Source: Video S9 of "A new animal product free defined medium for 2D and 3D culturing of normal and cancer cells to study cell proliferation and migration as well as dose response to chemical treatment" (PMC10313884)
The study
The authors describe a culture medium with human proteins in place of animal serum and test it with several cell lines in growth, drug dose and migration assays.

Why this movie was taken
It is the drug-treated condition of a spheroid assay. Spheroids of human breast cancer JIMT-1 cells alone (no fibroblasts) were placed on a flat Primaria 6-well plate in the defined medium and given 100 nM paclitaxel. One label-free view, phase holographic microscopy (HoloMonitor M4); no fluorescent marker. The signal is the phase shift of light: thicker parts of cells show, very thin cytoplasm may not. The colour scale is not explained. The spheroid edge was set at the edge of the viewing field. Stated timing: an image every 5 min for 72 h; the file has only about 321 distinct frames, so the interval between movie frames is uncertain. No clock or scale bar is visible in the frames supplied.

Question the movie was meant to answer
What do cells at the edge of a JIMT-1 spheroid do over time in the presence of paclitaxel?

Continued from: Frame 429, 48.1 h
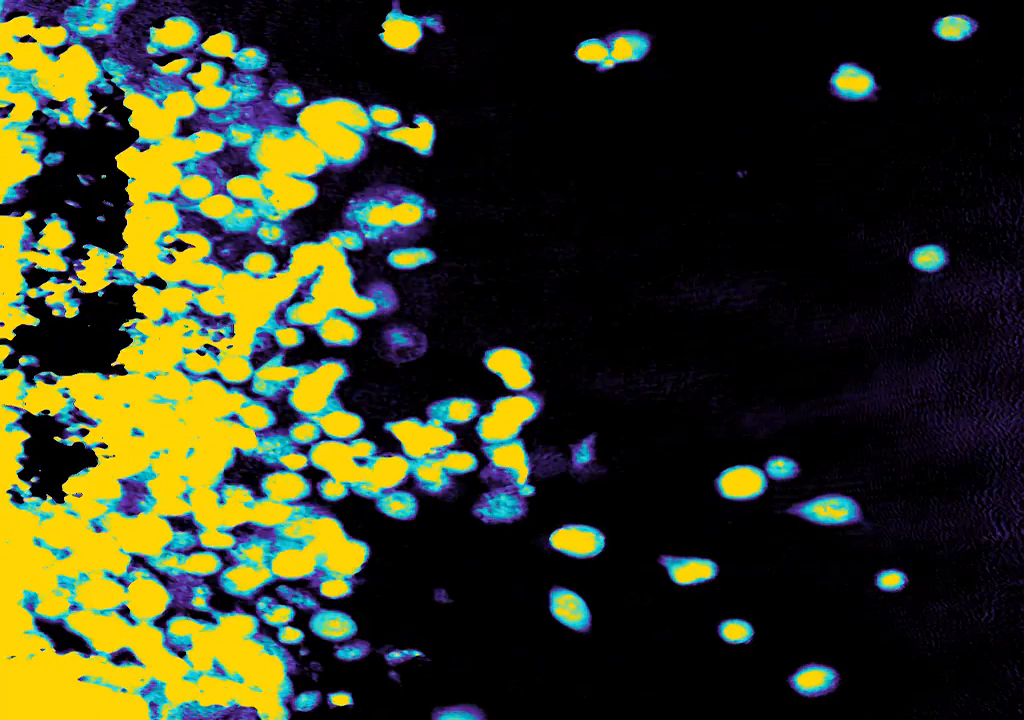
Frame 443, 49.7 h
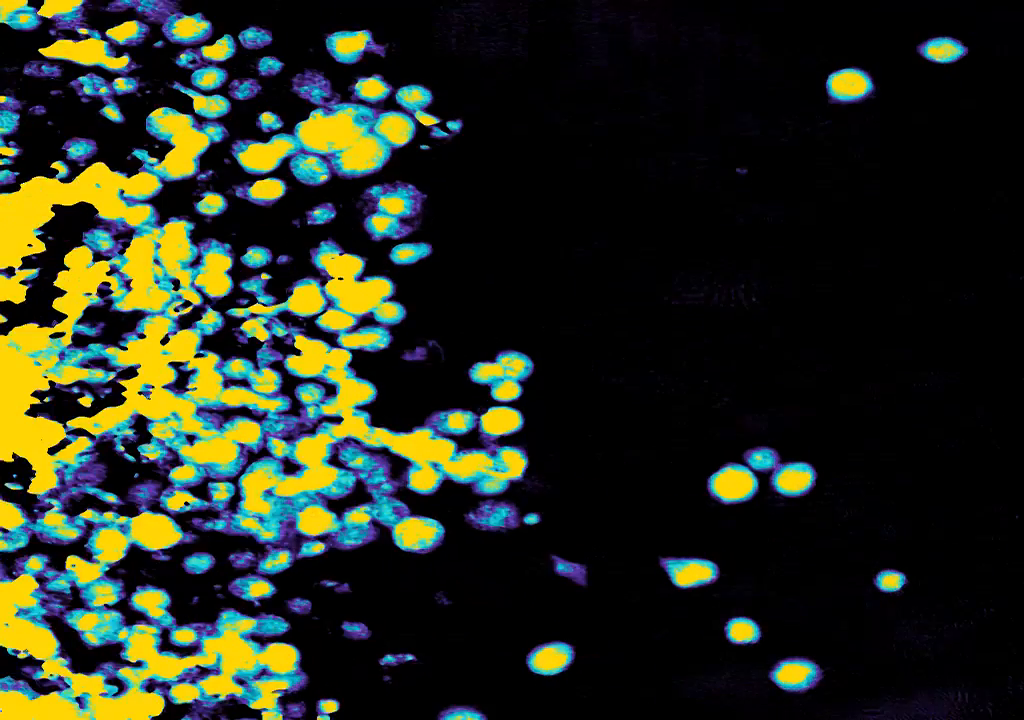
Under paclitaxel, edge cells still relocate individually, but the halo gains no ground. An oval stray crosses three to four cell widths inward, mostly before 48.9 h, then stops at the halo's rim, while another stray leaves outward. The large round stray hardly moves, so crawling or very local drift fits better than general flow.

Two strays change shape while staying free. The tapered traveller pulls in its tip and becomes thick and round by 49.5 h beside the large stray; a lower oval one rounds up by 48.4 h. Either could be entering mitosis or weakening its adhesion.

A very thin body at the rim keeps a ring-like outline around a small core; the fuller disc at 48.1 h reflects a raised phase baseline. It is probably a dead or dying cell, although no moment of death is visible. The triangular upper-rim cell seems to fall into pieces at 49.3 and 49.7 h but is whole between them at 49.5 h, so this is a phase error in a thick cell, not death. In the two-lumped cell, the thick parts of both lumps become smaller by 49.5 h. A rim pair resolves into three bodies from 48.9 h; a hidden neighbour emerging is likelier than division, which I cannot exclude.

The halo's thickening and thinning mostly follow the phase baseline.

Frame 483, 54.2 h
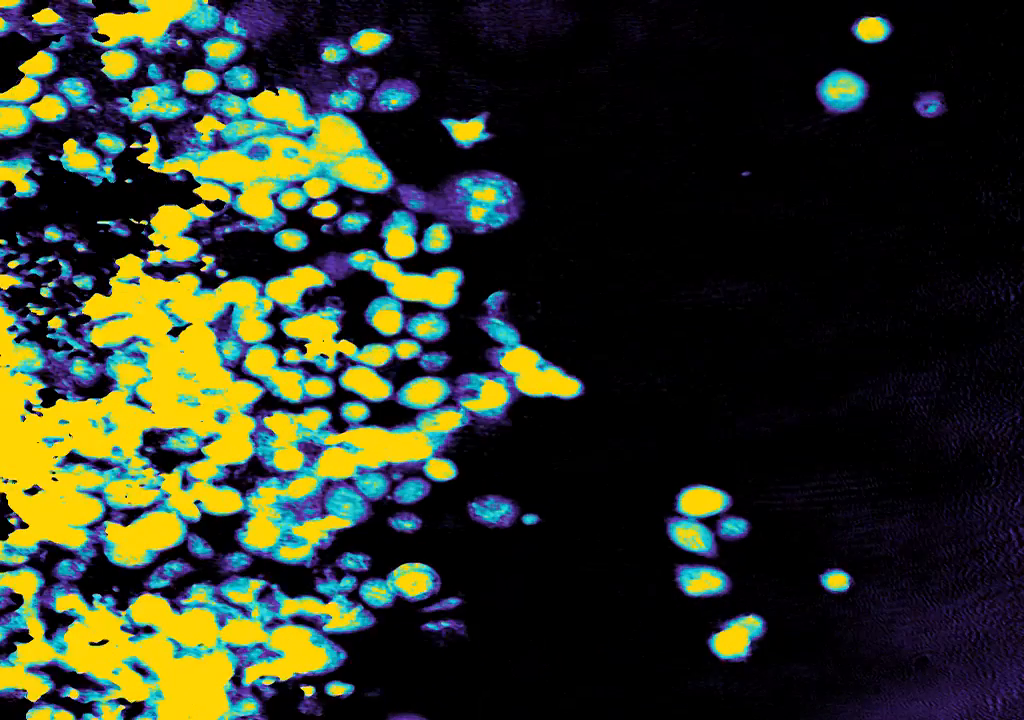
Paclitaxel-treated edge cells are changing form and regrouping, but few escape. At the upper rim, the two-lumped cell moves outward about two cell widths, mostly after 52.8 h, trailing thin cytoplasm, so it is probably still alive and crawling. Its lumps have become small: one falls below full thickness by about 51.3 h, as flattening or condensing nuclei, or engulfed cells being digested, might do. The thick giant nearby shows round, low-phase holes clearly from 51.2 h, then stretches among its neighbours. These could be vacuoles, probably from stress, although engulfed cells or phase error could look similar.

Lower in the halo, the large, long-rounded cell becomes a thinner, ringed disc from about 52.8 h without dividing, as expected of late slippage or renewed spreading.

Several strays gather into a column while another enters the lower halo by about 52.8 h; a mottled disc at the rim barely moves, excluding whole-view drift. The middle rim extends a short chain outward as the one below it withdraws.

The triangular upper-rim cell turns and becomes star-shaped from about 51.3 h, so it is attached and alive. I see no clear division.

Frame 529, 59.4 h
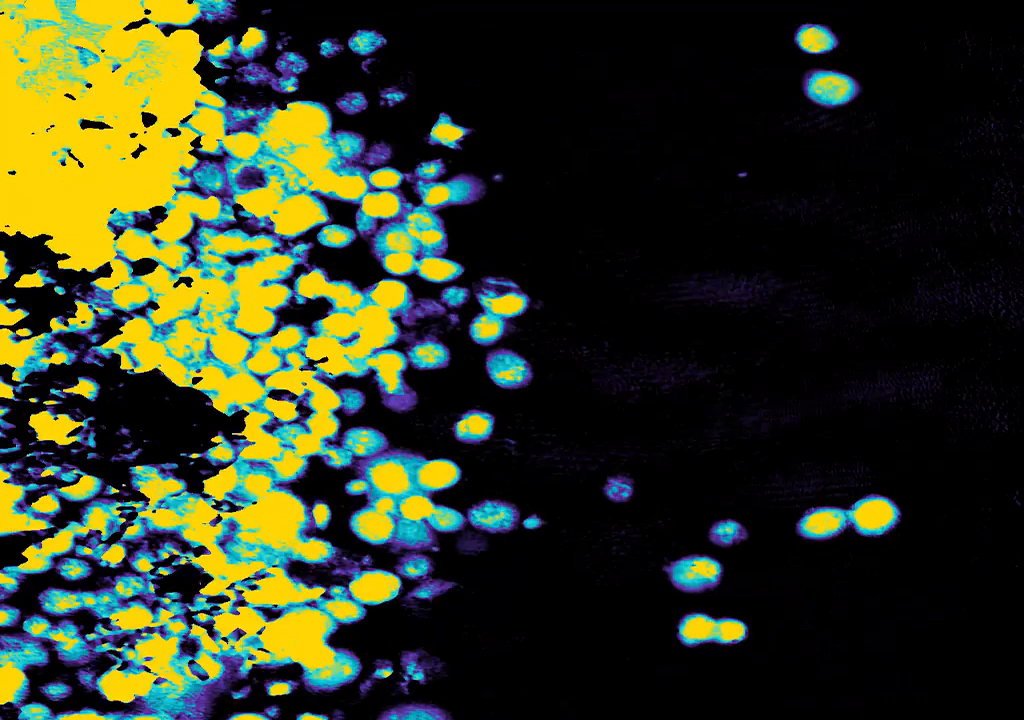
Paclitaxel-treated cells still move, but at the edge they now show wear more than escape. The upper two-lumped cell keeps its broad thin skirt to 56 h, then loses it abruptly by 56.3 h and persists as a ragged remnant with two small cores. The remnant is still at the rim at 58.7 h; at 59 h a similar ragged body lies more than ten cell widths away, and then it is gone. The cell has probably died and detached, so its two-bodied state was survivable only for a time.

The middle chain breaks up: a thick cell at its tip slides along the rim, then inward, so its advance is lost. Two strays in contact travel outward together, mostly after 57.7 h, the rear one stretching before it rounds again. The large round stray farthest up stays single and in place but becomes thinner and broader between about 54 and 59 h without dividing, as spreading or slippage would look. The rim's mottled disc hardly moves, excluding shared flow. A small, faint stray sweeps many cell widths toward the halo before 55.9 h, then slows to a stop; passive drift of a detached body fits better than crawling.

One low-phase hole beside the giant persists, favouring a vacuole or enclosed gap over phase error. The sudden mass at 59.4 h is probably phase failure. I see no clear division.

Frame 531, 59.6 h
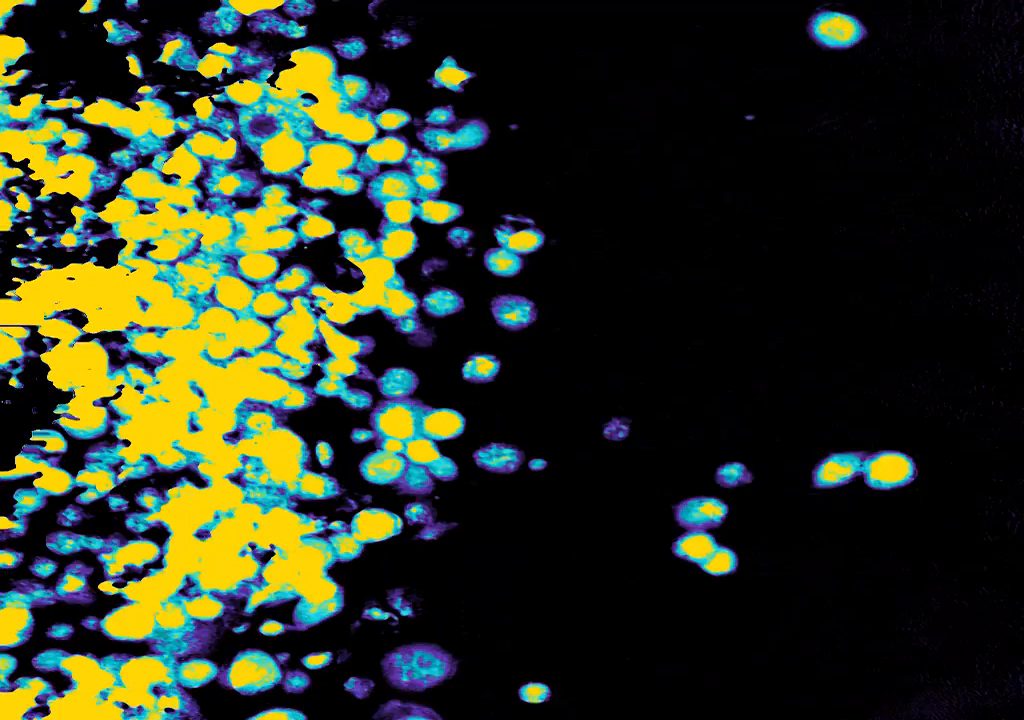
The edge cells rearrange only slightly over this step. Halo cells, rim cells and far strays nearly all shift together by about one or two cell widths with their spacing preserved, so the view jumped and no collective migration occurred.

Relative to these neighbours, a thick stray pair closes in on the oval cell beside it and rotates, so local contact-making continues under paclitaxel. The two thick cells at the middle rim move outward by no more than half a cell width. One stray of the outer pair becomes thinner and more elongated while staying joined to its round partner, probably spreading or pulling on adhesions.

The spheroid-side mass breaks up into separate cells in a single step, supporting phase failure at 59.4 h. The low-phase hole beside the giant survives the jump and baseline change, so it is a real vacuole or enclosed gap. The jump brings a broad, mottled disc fully into view, perhaps another cell flattened after slippage. I see no clear division or new death.

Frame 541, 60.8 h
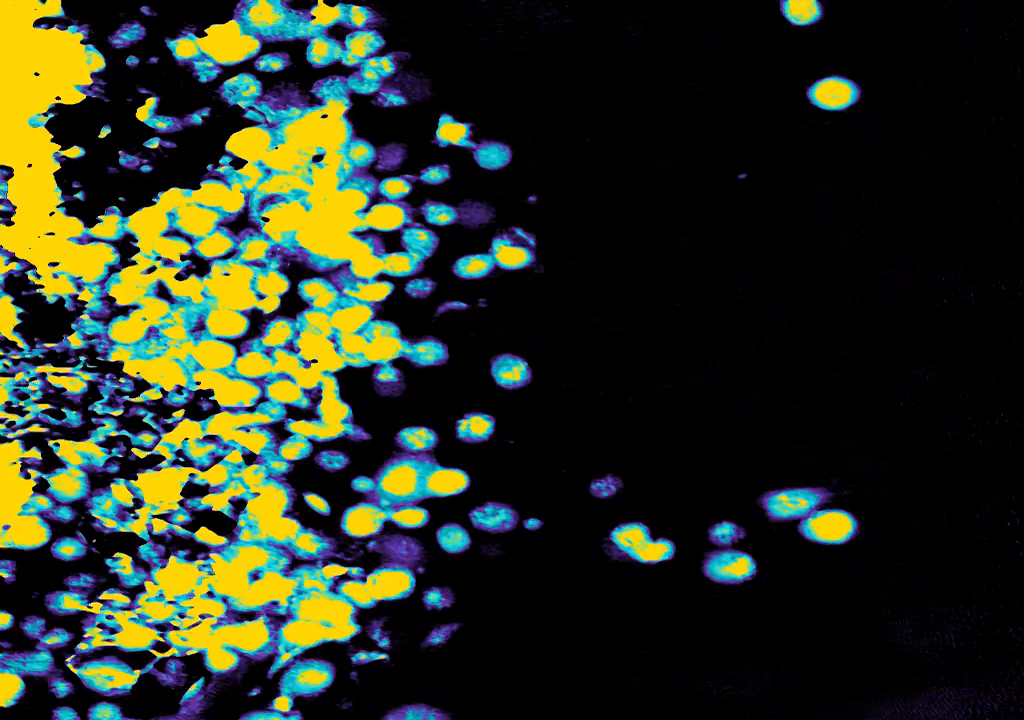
Under paclitaxel, the loosely attached edge cells regroup without a net advance. After another jump of the whole view by 59.9 h, two stray pairs move inward, by one to nearly two cell widths by 60.2 h, while a small stray between them stays put. This burst looks too fast for crawling, so weak adhesion and local drift are likelier. The inner pair leaves its oval neighbour, so the contact I reported was transient. In the outer pair, one cell rounds up, then thins by 60.5 h and draws out tapered ends by 60.8 h, as a spreading cell would. The large round stray farthest up does the opposite: after several hours broad and thin it is compact and thick again by 60.5 h, so its thinning was reversible.

At the upper rim, a cell stretches at 60.2 h and rounds up about a cell width away, probably by active crawling. A pale, thin disc remains beneath its old position and another appears lower down; these may be dead cells losing contents, or thinly spread ones.

The hole beside the giant narrows to a crescent among thick neighbours, favouring an enclosed gap over a vacuole. The spheroid-side mass flickers, as phase failure would. I see no clear division.

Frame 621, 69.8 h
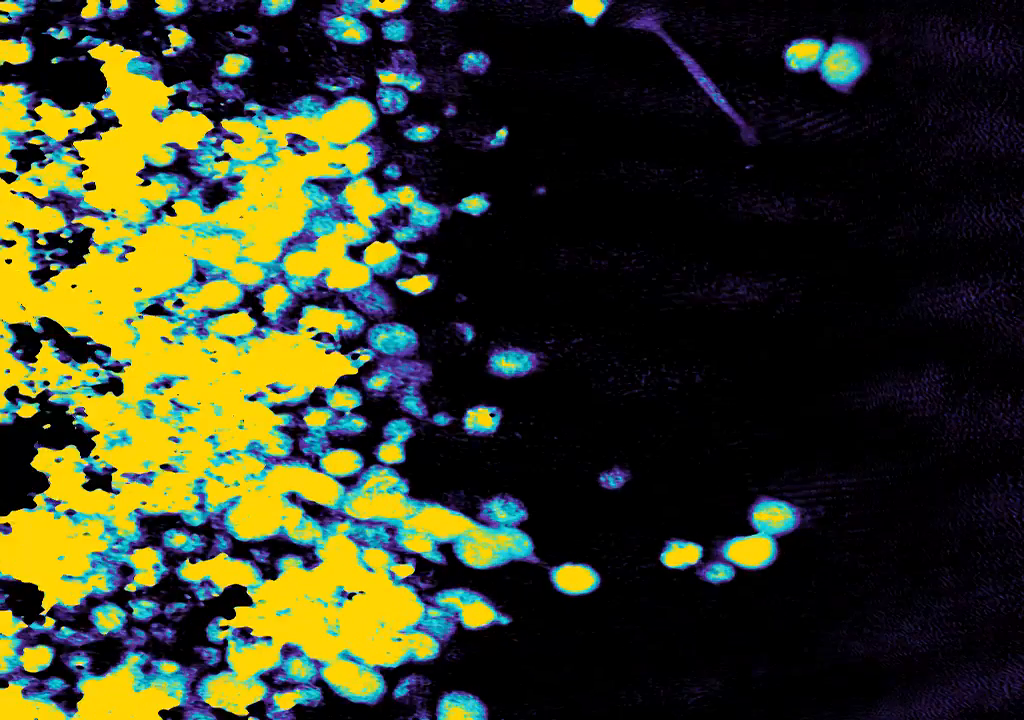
At the upper rim, one cell now clearly escapes: a thin, well-spread cell emerges by 63.8 h with a drawn-out tail, becomes fan-shaped, then moves outward about seven cell widths to end as a long spindle with widened tips. Its shape and persistent path fit actin-driven crawling with front-rear polarity, so my picture of movement without sustained escape does not hold for every cell. Such thin, drawn-out cells are common in this study's untreated JIMT-1 spheroid movie, so it more probably shows a normal form of this line still possible under paclitaxel than a special tolerant state. JIMT-1 contains phenotypically different subpopulations (PMC4765157), but this movie cannot identify them. A thick, angular neighbour also moves outward until about 65 h, then along the rim.

At the lower rim, a thick cell pulls out two or three widths, mostly after 66.7 h, with stretched cells and a thin tether behind it.

The strays still regroup: four gather by 63.8 h and later string out, while an upper stray goes inward, reverses and joins the large round one by 66.7 h. That cell, thick again since about 60.5 h, thins a second time and gains a skirt by about 69 h, without dividing. Repeated thinning and rounding fits changing adhesion better than slippage. I see no clear division.

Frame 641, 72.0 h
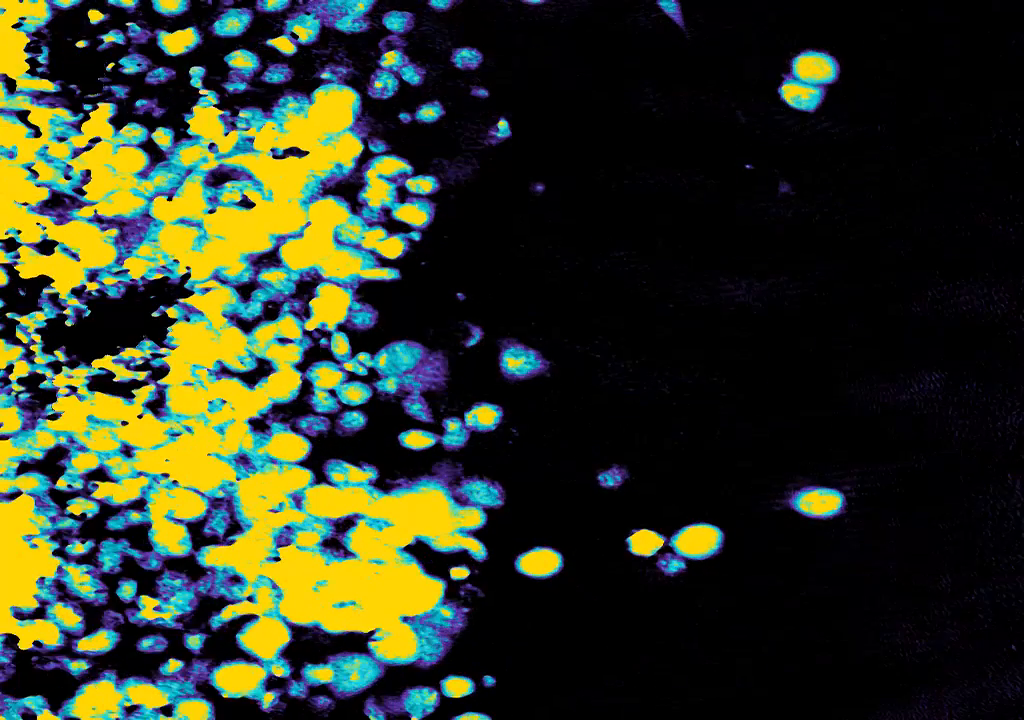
The polarised spindle cell at the upper rim changes course rather than continuing outward. Its far end first stretches farther into open plastic as its body thickens. From about 70.5 h the body moves back along the spindle, trailing an increasingly thin tail, and by 72 h it has almost left the view. A faint speck near the old tail end may be left-behind membrane. Actin-driven crawling still fits, but I overstated its persistent outward escape.

Among the lower strays, one cell swings around its thick partner, spreads by 71.2 h, then separates outward and rounds up; the other three move inward. The tethered lower-rim cell and the chain behind it also pull back, undoing their advance. In the upper pair, the skirted cell is thick again at 72 h, its second such reversal, which further weakens a slippage reading.

At 72 h, edge cells still move and regroup under paclitaxel, with little further outgrowth and no clear division. In one untreated spheroid movie from this study the halo gained a similar distance, but with many more long, thin spreading cells. Poor spreading therefore looks a likelier drug effect than blocked outgrowth, although one field of each cannot prove it.

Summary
JIMT-1 cells at a spheroid's edge must balance cell-cell cohesion against adhesion to the plastic, with actin driving crawling. Paclitaxel stabilises microtubules, which in other cancer cells stalls mitosis and can impair polarity. At 0 h a thick spheroid margin already had a loose halo of compact cells. The crowded zone pushed into this halo between about 13 and 16 h, and loose cells kept filling it. The halo's rim advanced mainly between about 27 and 43 h, by roughly four cell widths, and its covered area more than doubled over the whole movie, probably supplied mainly by the spheroid. Thereafter cells crawled, met and separated, but most outward excursions reversed (43–49 h, 70–72 h). Some rounded cells stayed thick for many hours, one adjacent pair for about a day, and several later thinned without visibly dividing. A few cells turned ragged and probably died, most clearly at 56–59 h. One polarised cell left the upper rim after 63.8 h, then turned back. Single-frame view jumps, near 37.8, 44.3 and 59.6 h, and flickering phase failure limit precise measurement. The frame interval is uncertain, so the hours may be overstated.

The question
With paclitaxel, edge cells loosen from the spheroid, accumulate in a halo and keep moving individually, but they gain little open plastic after about 43–46 h. Compare 0, 36, 46.4 and 72 h: the halo fills and widens, then its outer limit stays roughly in place while strays rearrange. I saw no clear division and only scattered probable deaths. In the study's untreated JIMT-1 spheroid movie the halo widened by a similar six cell widths overall, so reduced outgrowth is not shown. The clearer difference is shape: untreated cells repeatedly draw out into long, thin spindles, whereas here only one clear spindle appears, late. Compact, round halo cells occur in both, so roundness alone is not a drug effect. The movie answers the question descriptively; one field per condition cannot prove a drug effect. Divisions could be missed in crowded or saturated regions, thickness alone cannot identify mitosis, and weak adhesion or drift explains some movement: at 42.1–42.3 h a large stray apparently shifted about five cell widths almost at once.

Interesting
1. One upper-rim cell carried two thick lumps from about 26.5 h, turning and crawling with them. The lumps shrank from about 49 h, the cell lost its thin skirt at 56.3 h, and the remnant probably detached near 59 h. I am fairly confident of two bodies in one cell that then died, less of what they were. Multiple nuclei and micronuclei have been reported after forced slippage from paclitaxel arrest (PMC5711930), so two equal, cell-sized bodies could instead reflect failed cytokinesis, fusion or engulfed cells. Live H2B and membrane reporters, starting before drug addition, would test this.

2. A rim cell became fan-shaped, then a long spindle between 63.8 and 69.8 h, before reversing. Its polarised crawling is convincing. Because such cells are common without drug, it probably shows a normal JIMT-1 form that paclitaxel makes rarer; that rarity is a guess from single fields. Counting spindles in many treated and untreated spheroids, with microtubule, vimentin and E-cadherin staining, would test it.

3. Some rounded cells thinned without dividing. One far stray thinned at about 54–59 h, rounded again by 60.5 h, thinned near 69 h and was thick once more at 72 h. Rounding may therefore reflect weak, reversible adhesion as well as mitotic arrest. Confidence is good for the reversals, low for their cause. A cyclin B1 reporter with phospho-histone H3 and paxillin staining would separate these possibilities.

